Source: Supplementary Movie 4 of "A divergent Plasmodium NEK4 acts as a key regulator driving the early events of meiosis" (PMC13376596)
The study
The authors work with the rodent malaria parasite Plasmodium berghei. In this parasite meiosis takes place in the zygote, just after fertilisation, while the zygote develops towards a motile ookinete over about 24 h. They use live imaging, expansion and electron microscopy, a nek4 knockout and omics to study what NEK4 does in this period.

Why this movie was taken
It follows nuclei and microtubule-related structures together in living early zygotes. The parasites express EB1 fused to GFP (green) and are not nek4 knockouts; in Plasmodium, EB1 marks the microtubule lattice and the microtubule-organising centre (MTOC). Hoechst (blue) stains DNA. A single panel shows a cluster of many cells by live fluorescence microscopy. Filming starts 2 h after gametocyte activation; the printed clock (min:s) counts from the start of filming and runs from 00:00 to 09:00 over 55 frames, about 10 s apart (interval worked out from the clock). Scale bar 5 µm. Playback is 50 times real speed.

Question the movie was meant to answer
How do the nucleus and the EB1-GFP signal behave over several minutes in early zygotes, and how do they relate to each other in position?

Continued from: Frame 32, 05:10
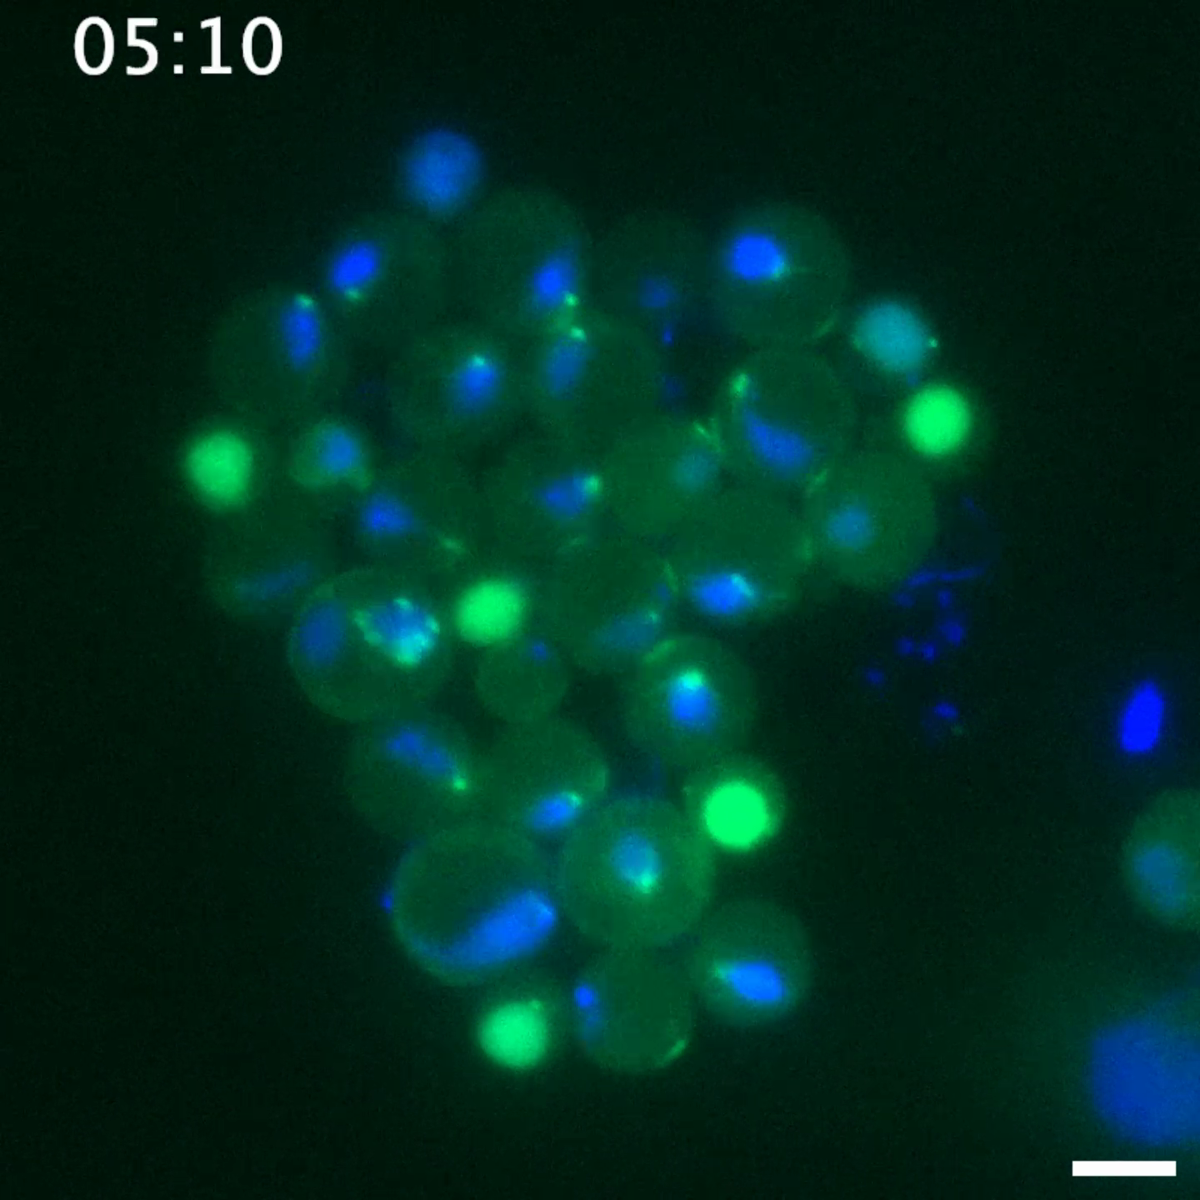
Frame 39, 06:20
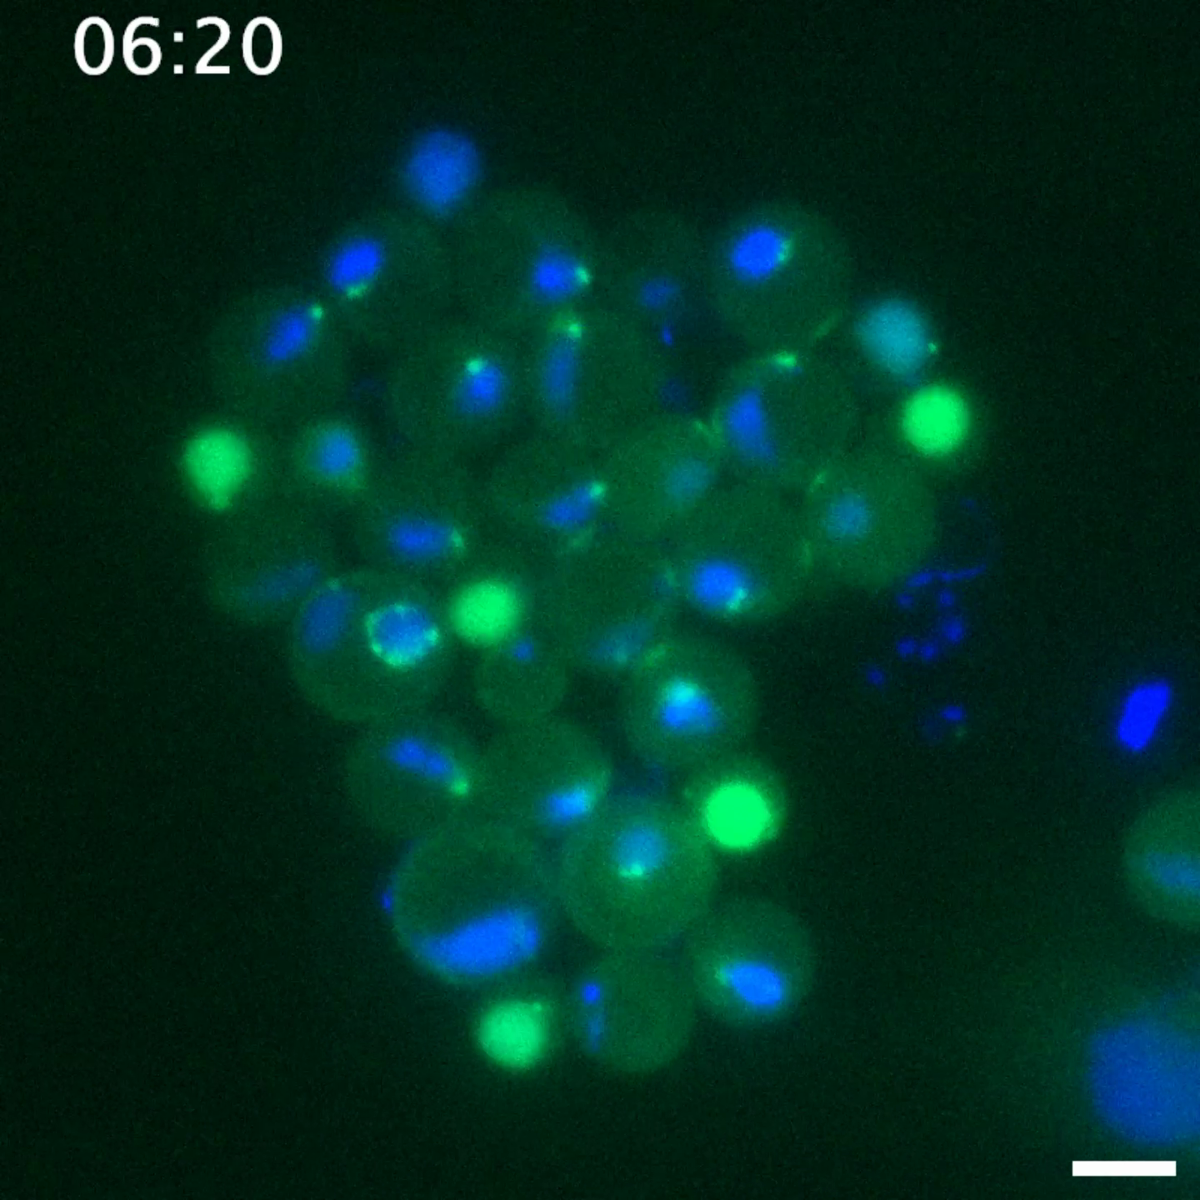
The zygotes' MTOCs keep repositioning their nuclei, sometimes by circling and sometimes by drawing the nucleus in. In the upper-right zygote, the EB1 focus continues in the same direction, from the upper-left edge to the top, but slows to a creep after about 05:50. The nucleus follows from the bottom to the left flank. Both have now gone about three-quarters of the way around the cell since about 03:10, a persistence that random jostling would not easily produce. The bulk DNA stays about 3 µm behind the focus, yet a small Hoechst-positive patch sits right beside the focus on its inner side. It may be chromatin drawn out to the MTOC, which would tie chromosomes to it as in a telomere or centromere cluster, or DNA of an organelle such as the apicoplast.

The left-central zygote adds a different case: its marginal EB1 signal barely moves while the nucleus advances almost 2 µm, lengthens and meets it. The earlier separation was therefore probably a stretched or out-of-focus link rather than uncoupling, and an anchored MTOC may reel the nucleus in. The upper-central nucleus likewise lengthens beneath a nearly stationary focus. In the right-central zygote, EB1 shifts round the nuclear tip as the nucleus rounds up.

The EB1-rimmed DNA mass quickly rounds up again with a punctate rim, so its irregular shape was transient.

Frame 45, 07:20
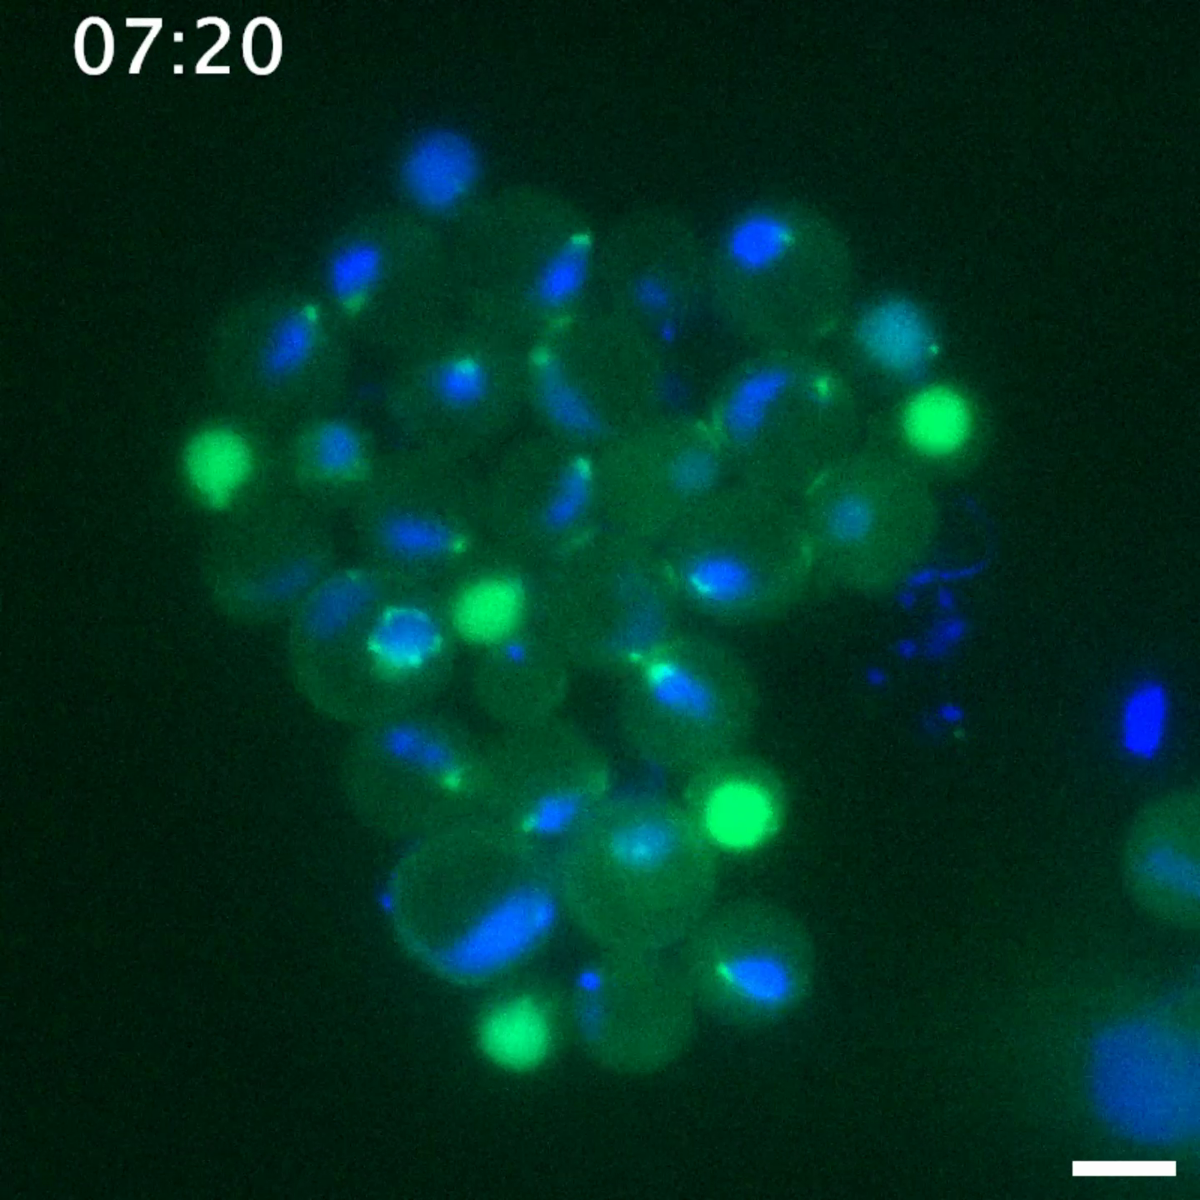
The zygotes' MTOCs keep sweeping their nuclei around, and the upper-right zygote has now nearly completed a circuit. Its EB1 focus pauses at the top, jumps about 1.4 µm at 07:00 and settles at the upper right, about 330° round from its place at 03:10. The nucleus follows up the left flank and stretches toward it, after about 305°. Four minutes in one direction, with runs and pauses, suggests force on the MTOC that comes in bursts, probably along the cortex. The Hoechst-positive patch travels with the focus, so it is attached to the MTOC or to the nuclear tip there.

The upper-central zygote shows how compliant the nucleus is: its focus slides down the left margin, mostly after 06:50, and the nucleus lengthens and bends into a curve along the cell edge. The EB1 patch above it is a marginal arc that was there before and simply stays in place. In the lower right-of-centre zygote, the focus shifts to the upper-left edge by about 06:40, and the compact nucleus promptly lengthens behind it.

The right-central zygote's focus instead passes along the lower side of the nucleus from one end to the other, so the MTOC can change position relative to the bulk chromatin. Most marginal arcs stay put, and the EB1-rimmed DNA mass remains rimmed but uneven.

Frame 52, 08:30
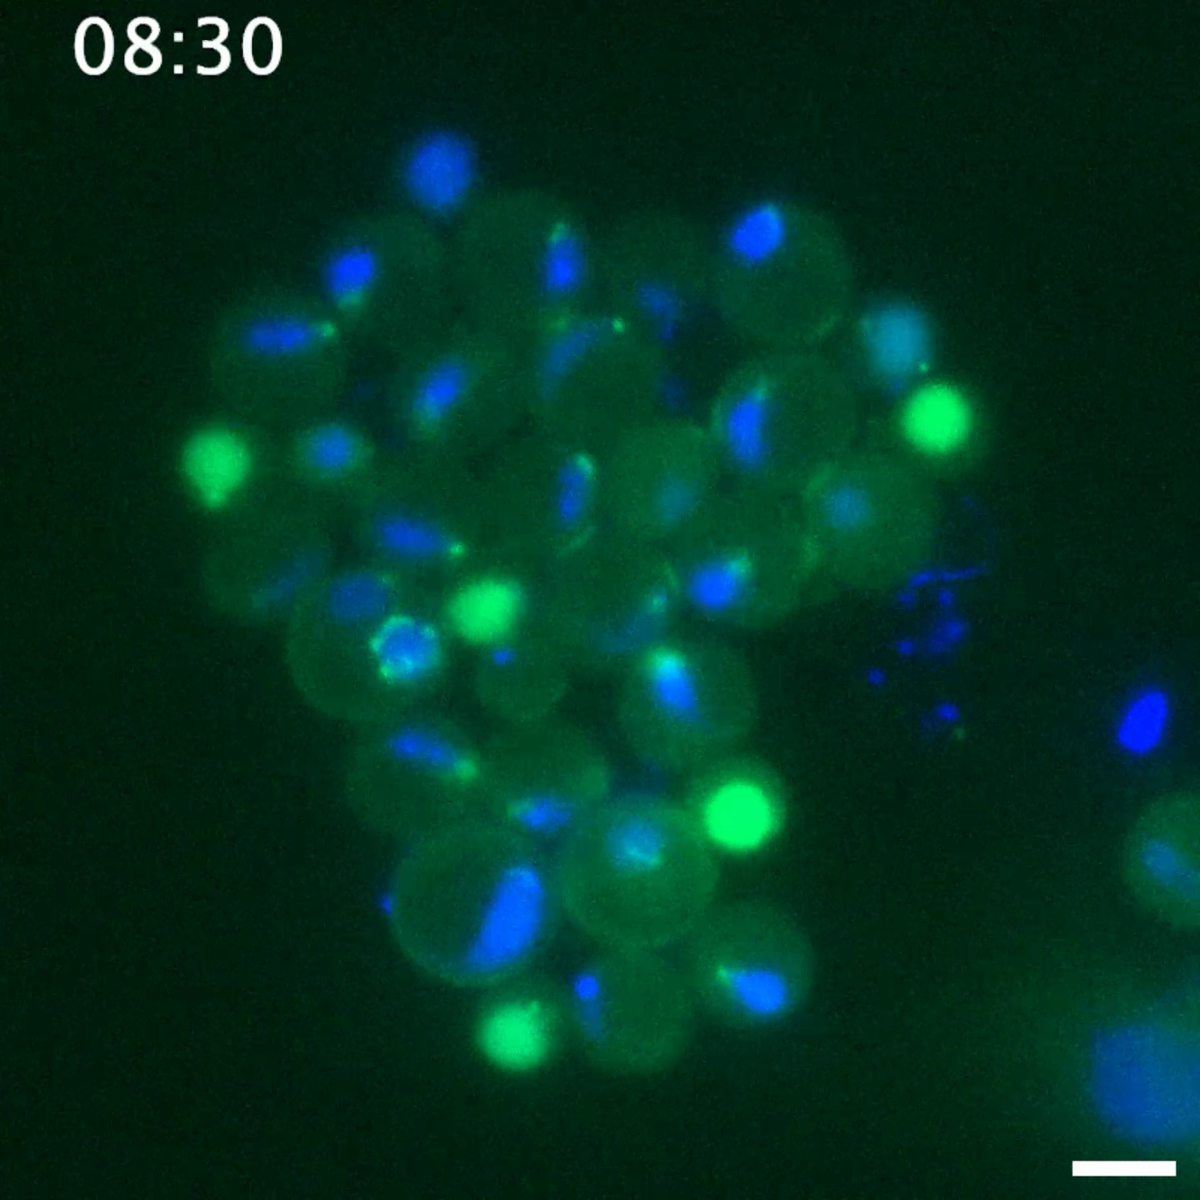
The zygotes' MTOCs are now reversing course as well as sweeping, so the force on them can switch direction. In the upper-right zygote, the EB1 focus holds at the upper right until 07:50, then turns back and by 08:30 has returned about 3 µm leftward along the edge. It heads toward its nucleus, and the gap between them shrinks from about 3.5 to 2 µm, yet the nucleus moves on down the left flank ahead of it and steepens. Towing cannot explain a nucleus that moves ahead of its focus, so relaxation, pivoting or microtubule pushing probably contributes here. The upper-central focus also reverses, running about 4 µm up and over the margin, mostly before 08:00. Its nucleus straightens by about 07:40 and is then drawn into a thin curve behind it.

The right-central focus moves round the nucleus to its upper-right end, and the nucleus pivots with it. In the upper-central zygote's left neighbour, EB1 fades from the nuclear top and reappears beneath by 08:00, probably passing out of focus, and the nucleus then lengthens toward it.

The faint nucleus beside the lower right-of-centre zygote has its own focus, which shuttles: it runs more than 2 µm from the nucleus's lower end, at the shared border, back to its upper end by 08:10, retracing its earlier journey. The left-central focus and most marginal arcs stay put.

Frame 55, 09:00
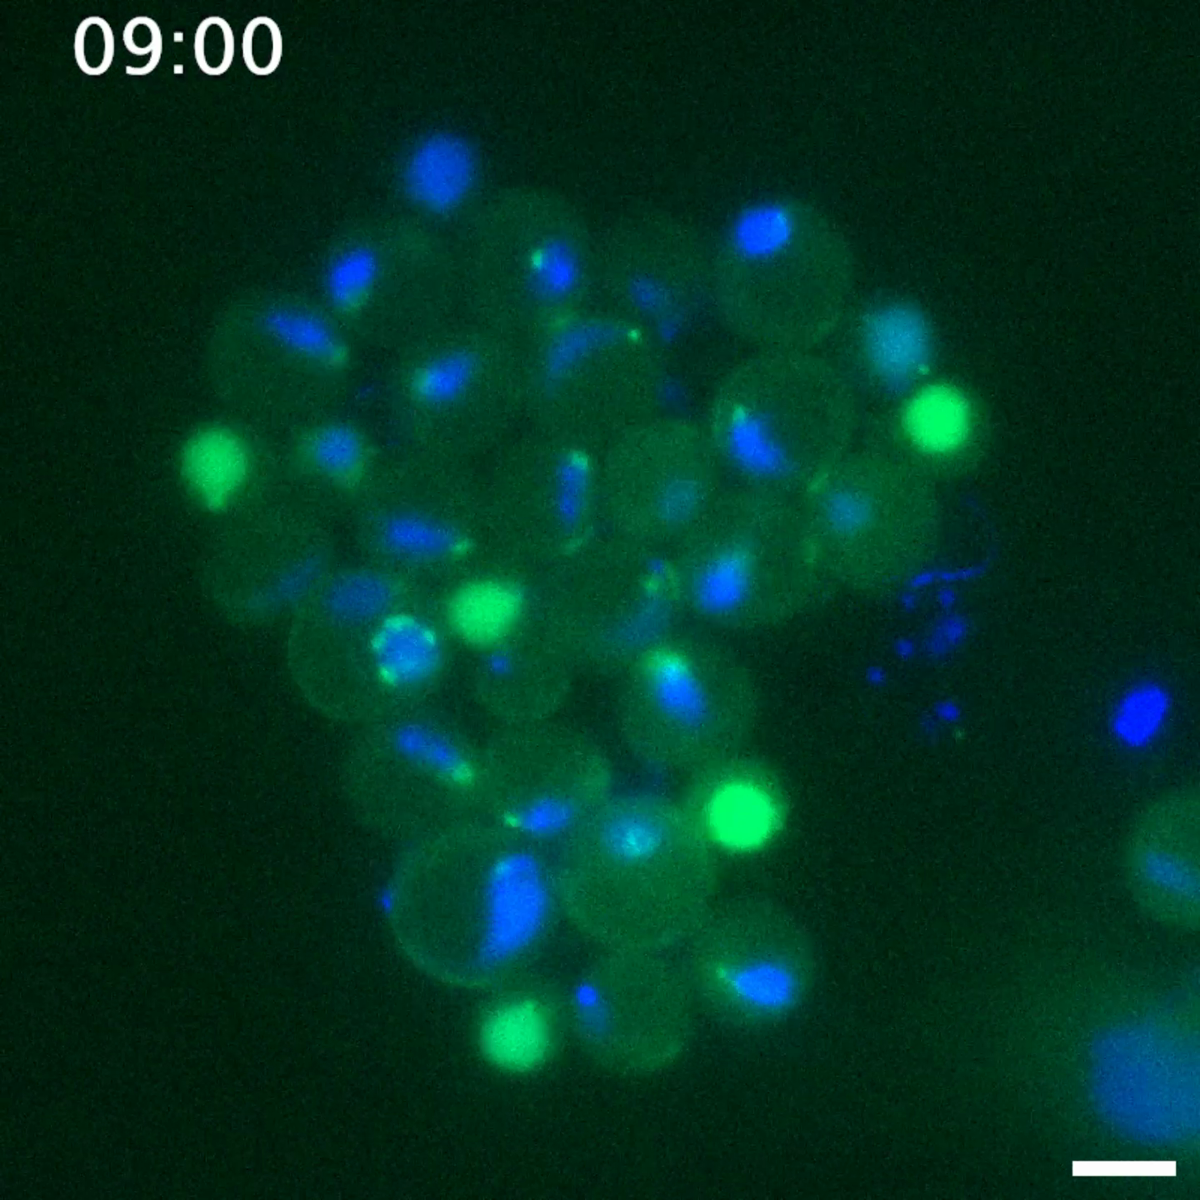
The zygotes are still moving their nuclei as filming ends, with no sign of settling or dividing, so this looks like a sustained activity rather than a one-off positioning step. In the upper-right zygote, the reversed EB1 focus continues about 1.5 µm down the left margin and now sits close to the nucleus. The nucleus tilts with its far end swinging toward the cell interior, so it pivots as a unit with the MTOC and still moves ahead of it. The far-left zygote's nucleus tilts likewise as its focus slides downward. In the uppermost zygote, the focus steps from the nuclear tip to its left side with little change in nuclear length, so an MTOC can move over the nuclear surface without stretching the nucleus.

The upper-central focus instead creeps rightward, keeping its nucleus curved. The large lower-left cell's DNA mass stands more upright, with a small EB1 focus at its upper end, so this big nucleus turns with a focus as the others do. The left-central focus and the central marginal arc hold still, and the rimmed DNA mass stays punctate.

The movie supports MTOC–nucleus coupling, probably microtubule-driven; it cannot identify the motor or resolve how individual chromosomes move inside the nucleus.

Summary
In early *Plasmodium* zygotes the nucleus moves together with its MTOC. An EB1-GFP focus sits at or near one nuclear tip, probably linked to the intact envelope, and forces on its microtubules probably turn and stretch the nucleus. Many zygotes were already polarised this way at 00:00. From the first minute, foci and nuclei moved by 1–2 µm per minute or more, in different directions in different cells. By 02:00 one focus had swept round its nucleus, which became a wedge pointing at it. The upper-right zygote's focus ran along the cell edge from about 03:10 in bursts and pauses, at up to about 0.18 µm/s. It had turned about 330° by 07:20 and then reversed. The upper-central nucleus bent into a curve one way by 07:20 and the other way by 08:10. Nuclei also shortened again, so the deformation is reversible. Movement continued at 09:00 without visible division. Cortical pulling, perhaps by dynein, is likely for the long circuit but untested, and does not explain every movement.

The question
The movie answers this clearly for position and partly for mechanism. In many zygotes the nucleus repeatedly turns, shifts and elongates, and the EB1 focus usually lies at the end toward which it stretches. The upper-right zygote shows this best: between 03:10 and 07:20 the nucleus followed the focus with a delay of about 20–30 s, and passed the bottom of the cell about 40 s after it. There the MTOC went first. After 07:50 the same focus turned back toward the nucleus, which moved on ahead of it, so towing is not the only mode; pivoting or pushing may act too. The coupling is not rigid, because foci sometimes move over the nuclear face or separate from the bulk DNA. One plane at 10 s intervals cannot separate these forces or show individual chromosomes. EB1 is also a spindle protein (PMC10199041), so part of the focus could lie inside the envelope.

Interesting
A small Hoechst-positive patch stays beside the upper-right zygote's EB1 focus from about 05:00 to 07:40, apart from the bulk DNA and stronger than GFP bleed would give. It may be chromatin drawn to the MTOC, as telomeres cluster at the leading edge of the moving fission yeast nucleus (PMC4359684), or organelle DNA. Confidence is moderate for the patch, low for its identity; telomere, centromere and apicoplast labels would decide.

Two weakly Hoechst-stained nuclei right of centre show no clear focus. One stays round and nearly still throughout; the other becomes oval at times and shifts about 1.6 µm between 07:40 and 09:00. The still one may belong to an unfertilised female, making fertilisation or MTOC formation the trigger for motion. Confidence is low; imaging females without fertile males would test it.

Marginal EB1 arcs mostly stay put while nearby nuclei swing, so a stable microtubule population may exist beside the dynamic one, perhaps early cortical microtubules. Confidence is high for stability, low for identity. Expansion microscopy with subpellicular and axoneme markers, plus photobleaching, would help.

The DNA mass rimmed by about five to seven EB1 puncta may be a male gametocyte nucleus that never released gametes, since those nuclei carry eight EB1 foci (PMC10199041). Confidence is low; a male reporter would test it. The large lower-left cell differs: it has a single small EB1 focus at one end of its DNA, clearest from 01:20 to 05:00 and at 09:00, and its DNA turns with that focus, so it behaves like the zygotes.

